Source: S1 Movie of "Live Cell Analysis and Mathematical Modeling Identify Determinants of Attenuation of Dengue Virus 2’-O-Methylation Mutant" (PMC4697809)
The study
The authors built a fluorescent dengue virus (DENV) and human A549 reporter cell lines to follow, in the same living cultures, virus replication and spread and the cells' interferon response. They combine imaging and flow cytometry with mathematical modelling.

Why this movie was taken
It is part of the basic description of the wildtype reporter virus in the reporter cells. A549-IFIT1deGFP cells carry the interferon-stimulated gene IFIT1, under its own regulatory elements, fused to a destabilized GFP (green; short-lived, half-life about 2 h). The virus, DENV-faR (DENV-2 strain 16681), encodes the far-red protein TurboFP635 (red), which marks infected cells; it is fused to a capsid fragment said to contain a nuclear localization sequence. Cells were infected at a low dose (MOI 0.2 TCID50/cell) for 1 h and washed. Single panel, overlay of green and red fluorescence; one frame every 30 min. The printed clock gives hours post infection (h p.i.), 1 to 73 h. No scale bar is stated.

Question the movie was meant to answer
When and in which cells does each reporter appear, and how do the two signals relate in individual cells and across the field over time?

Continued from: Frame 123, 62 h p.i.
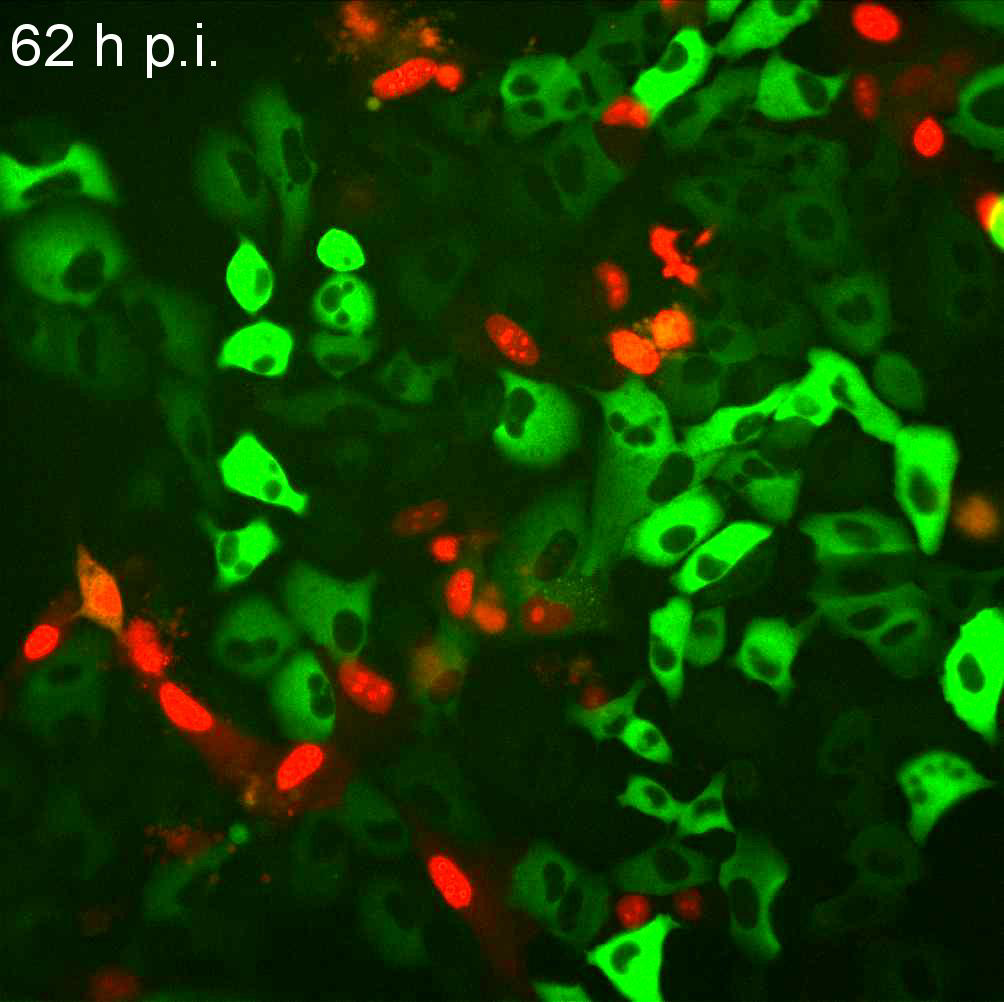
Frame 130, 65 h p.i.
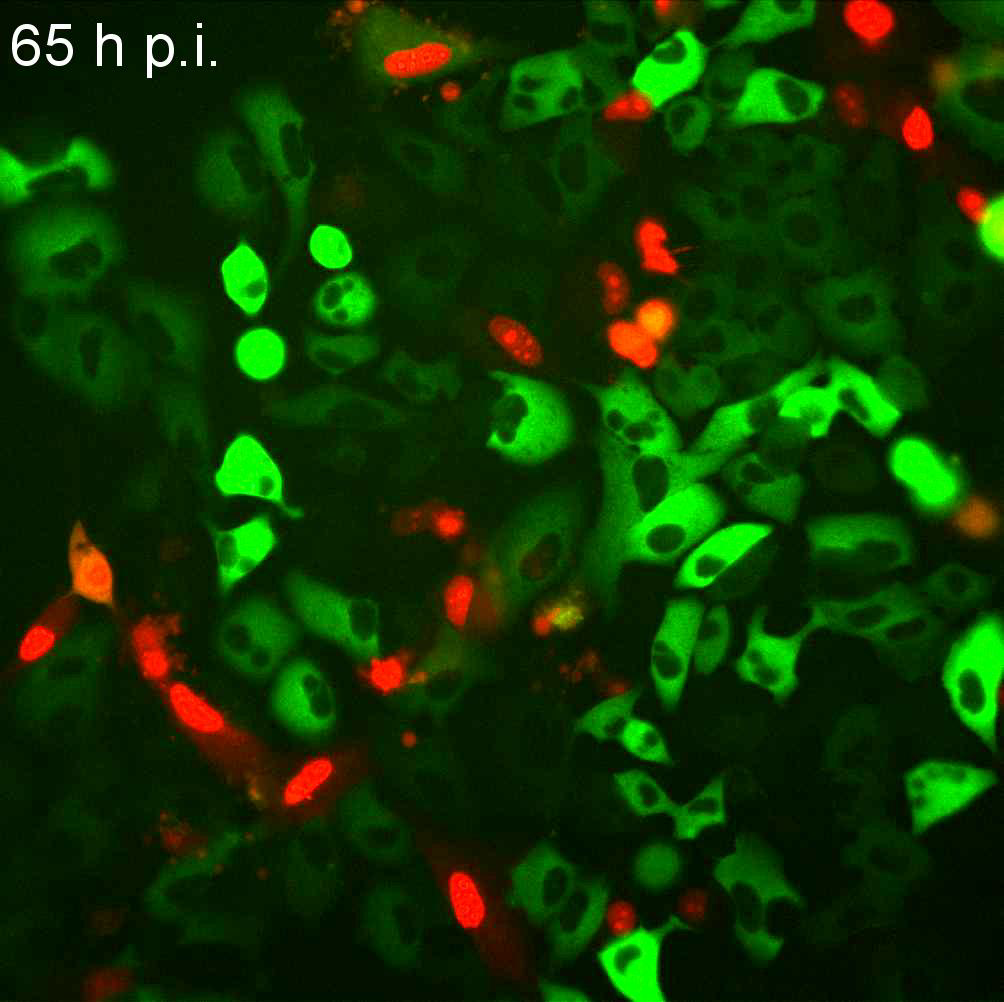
Infected cells keep dying while responders keep dividing, so the two populations diverge further. The speckled central double-positive collapses by 64 h into a compact remnant carrying both signals. Its fading IFIT1-deGFP had therefore preceded death by hours, making general stress or translational shutdown as plausible as viral antagonism. A neighbouring infected cell to its left, without obvious deGFP, breaks into blebs over the same period, again resembling apoptosis.

By contrast, the responder that acquired TurboFP635 after IFIT1 stays spread, with its nucleus still faint; interferon may be restraining the virus, or infection may simply be recent. The surviving top-left infected cell, whose earlier weak deGFP had faded, gains it again and more strongly around its bright nucleus from about 64 h. IFIT1 expression in an infected cell can thus apparently return, although stress autofluorescence is possible.

A bright responder at the right and a weak one above the central group both round at 64 h and are splitting by 65 h. Two others, in the left column and near the bottom, remain spherical for over an hour, suggesting slower mitosis, though neither has divided yet.

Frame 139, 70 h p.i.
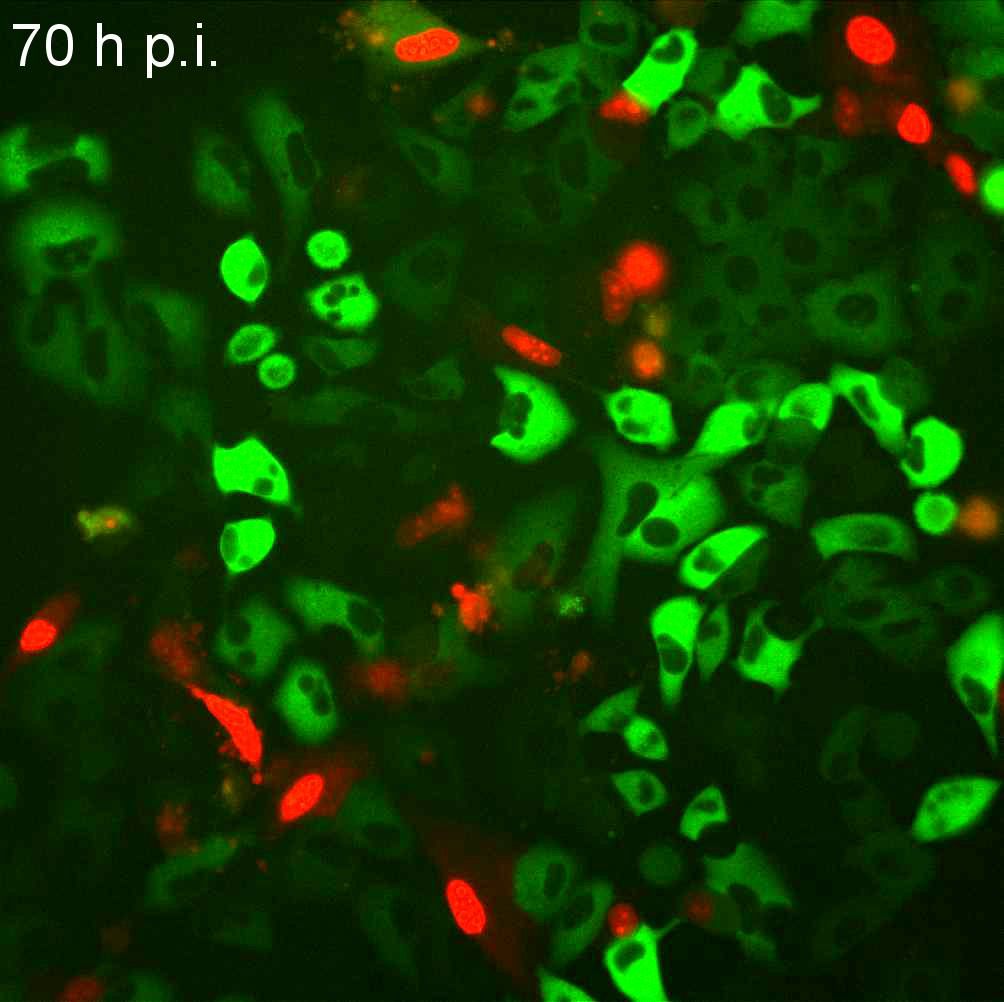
Interferon-responding cells still contain no new obvious infection as the established infected population erodes. The lower-left double-signal cell collapses around 68 h into a ragged remnant. By 70 h, an infected neighbour of it shrivels into a spiky sliver and a central one blebs, while the condensed pair right of centre fades. The weakly IFIT1-deGFP-positive sheet at the upper right stays free of visible TurboFP635 beside infected cells, consistent with interferon protection, although infection below detection is possible.

Death is not uniform: the upper-right infected nuclei persist, as do the late-deGFP cell at the top and the responder infected after IFIT1, whose TurboFP635 remains faint. From about 67 h another established infected cell, near the bottom, gains deGFP around its nucleus, probably late IFIT1 induction, unless a neighbour has moved over it.

The left-column responder splits by 67 h, confirming slow mitosis, and its daughters are still small and compact. The right-hand division leaves one spread and one round daughter. The round cell near the bottom is still undivided nearly six hours after rounding, and its deGFP has fallen to about a third. Prolonged mitosis, when transcription is largely shut down, would explain both; a loosely attached cell is the alternative.

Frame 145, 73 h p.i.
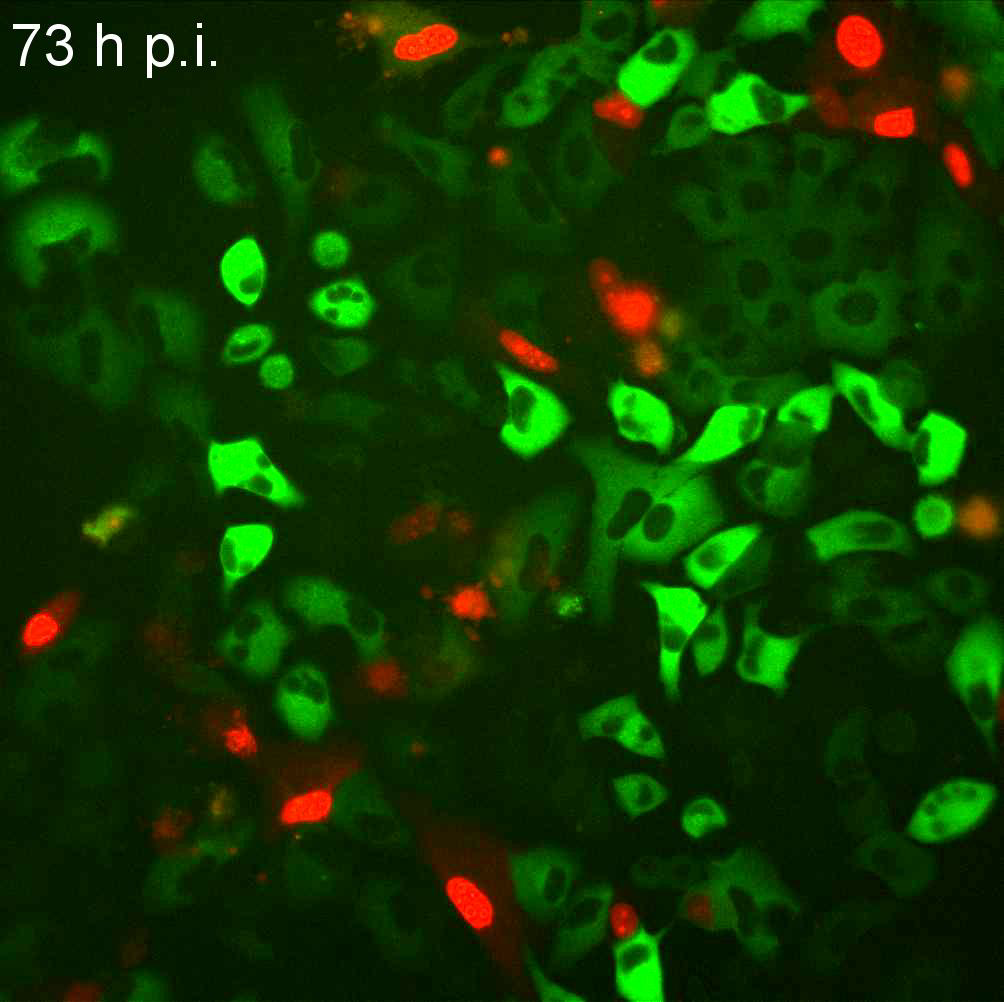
Over the last three hours of the movie, infected cells keep being lost without visible new infection, while most interferon responders hold IFIT1-deGFP. The shrivelled lower-left cell rounds into a bleb-fringed mass by 71 h and dwindles to a small remnant, and its infected neighbour's nucleus contracts into an angular shape. A nucleus at the upper right does the same from about 72 h; both may be condensing before death. The intense remnant of the cell that became angular at 57 h swings around right of centre without dispersing, so it is still tethered.

The round cell near the bottom finally divides: at 72 h the sphere gives way to two dim, separate cells with dark nuclei. It had stayed rounded for about eight hours, so this was a much delayed mitosis in an interferon-responding cell, and its deGFP ran down meanwhile. Small rounded left-column responders dim modestly and still have not spread, perhaps through slowing synthesis.

The infected cell near the bottom keeps gaining deGFP, the weak upper-right sheet stays free of TurboFP635, and the responder infected after IFIT1 remains faint. Overall, the programmes stay mostly separate: bystander IFIT1 probably limits spread, but rescues few established infections, and rare double-positives show that neither antagonism nor protection is absolute.

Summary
In this A549 layer, dengue infection and innate defence develop largely in separate cells. Neither programme is detectable through 22 h, when virus is presumably entering and replicating below detection. TurboFP635 first appears in nuclei at 23 h and marks over a dozen infected cells by 29 h. IFIT1-deGFP follows at about 26 h in cells mostly without TurboFP635, then spreads to several dozen from about 34 h. This fits secreted interferon acting on bystanders through JAK-STAT; in the companion Mx1deGFP movie, Mx1, another interferon-stimulated gene, also rises from about 35–40 h mostly in cells without TurboFP635. Because deGFP is short-lived, its persistence to 73 h means IFIT1 synthesis continues. Most infected cells lack deGFP even beside responders, which suggests blocked sensing or signalling; NS5-driven STAT2 degradation, known from other work (PMC3610674), is one candidate. From about 44 h, a few cells carry both reporters. Infected cells die from 36 h, in a cluster of at least eight at 44–50 h and again from about 56 h, often by apoptosis-like blebbing, while most responders remain intact. Few new infections appear late, so interferon probably limits spread, but this movie has no interferon-blocked control.

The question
The movie answers timing and cell identity clearly for this field. TurboFP635 becomes visible at 23 h and IFIT1-deGFP at about 26 h; the frames from 26 to 38 h show onset and recruitment. The signals are mostly mutually exclusive in individual cells but rise together across the field until about 50 h, after which both level off. Exceptions are a cell with virus about two hours before IFIT1 (41–43 h), one with IFIT1 before virus (by 61 h), and probable late IFIT1 in infected cells at the top (weakly from about 51 h, again from 64 h) and near the bottom (from about 67 h). By 73 h, responders outnumber the remaining infected cells. Mechanism is answered only partly: interferon, STAT2 and infection below detection are not visible, and 1–22 h is uninformative beyond the detection limit.

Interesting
1. Both kinds of cell divide. Infected cells split at 39, 48–49 and 55 h; the last pair of daughters fragments by 60 h. A responder rounded at 64 h divides only at 72 h, an unusually long mitosis. Infection does not always arrest the cycle, and mitosis may pass viral replication sites to both daughters. Division: confident; inheritance, and a link between interferon and mitotic delay: speculative. Test with a chromatin marker, viral RNA imaging and lineage tracking.

2. The virus-first double-positive loses IFIT1-deGFP from about 51 h, before collapsing by 64 h, while neighbours stay bright and its TurboFP635 holds. Viral antagonism or translational shutdown could precede death. The loss is clear and its cause uncertain; two other infected cells show weaker, less certain losses, and one of them later regains deGFP. Test with a constitutive destabilized reporter, IFIT1 RNA imaging and a caspase sensor.

3. IFIT1 levels differ persistently: compact bright cells and a weak upper-right sheet coexist from 45 to 73 h. This could reflect inherited signalling capacity, local interferon or hidden infection. The pattern is clear, its cause unknown. Test with uniform interferon, JAK inhibition and viral RNA staining.

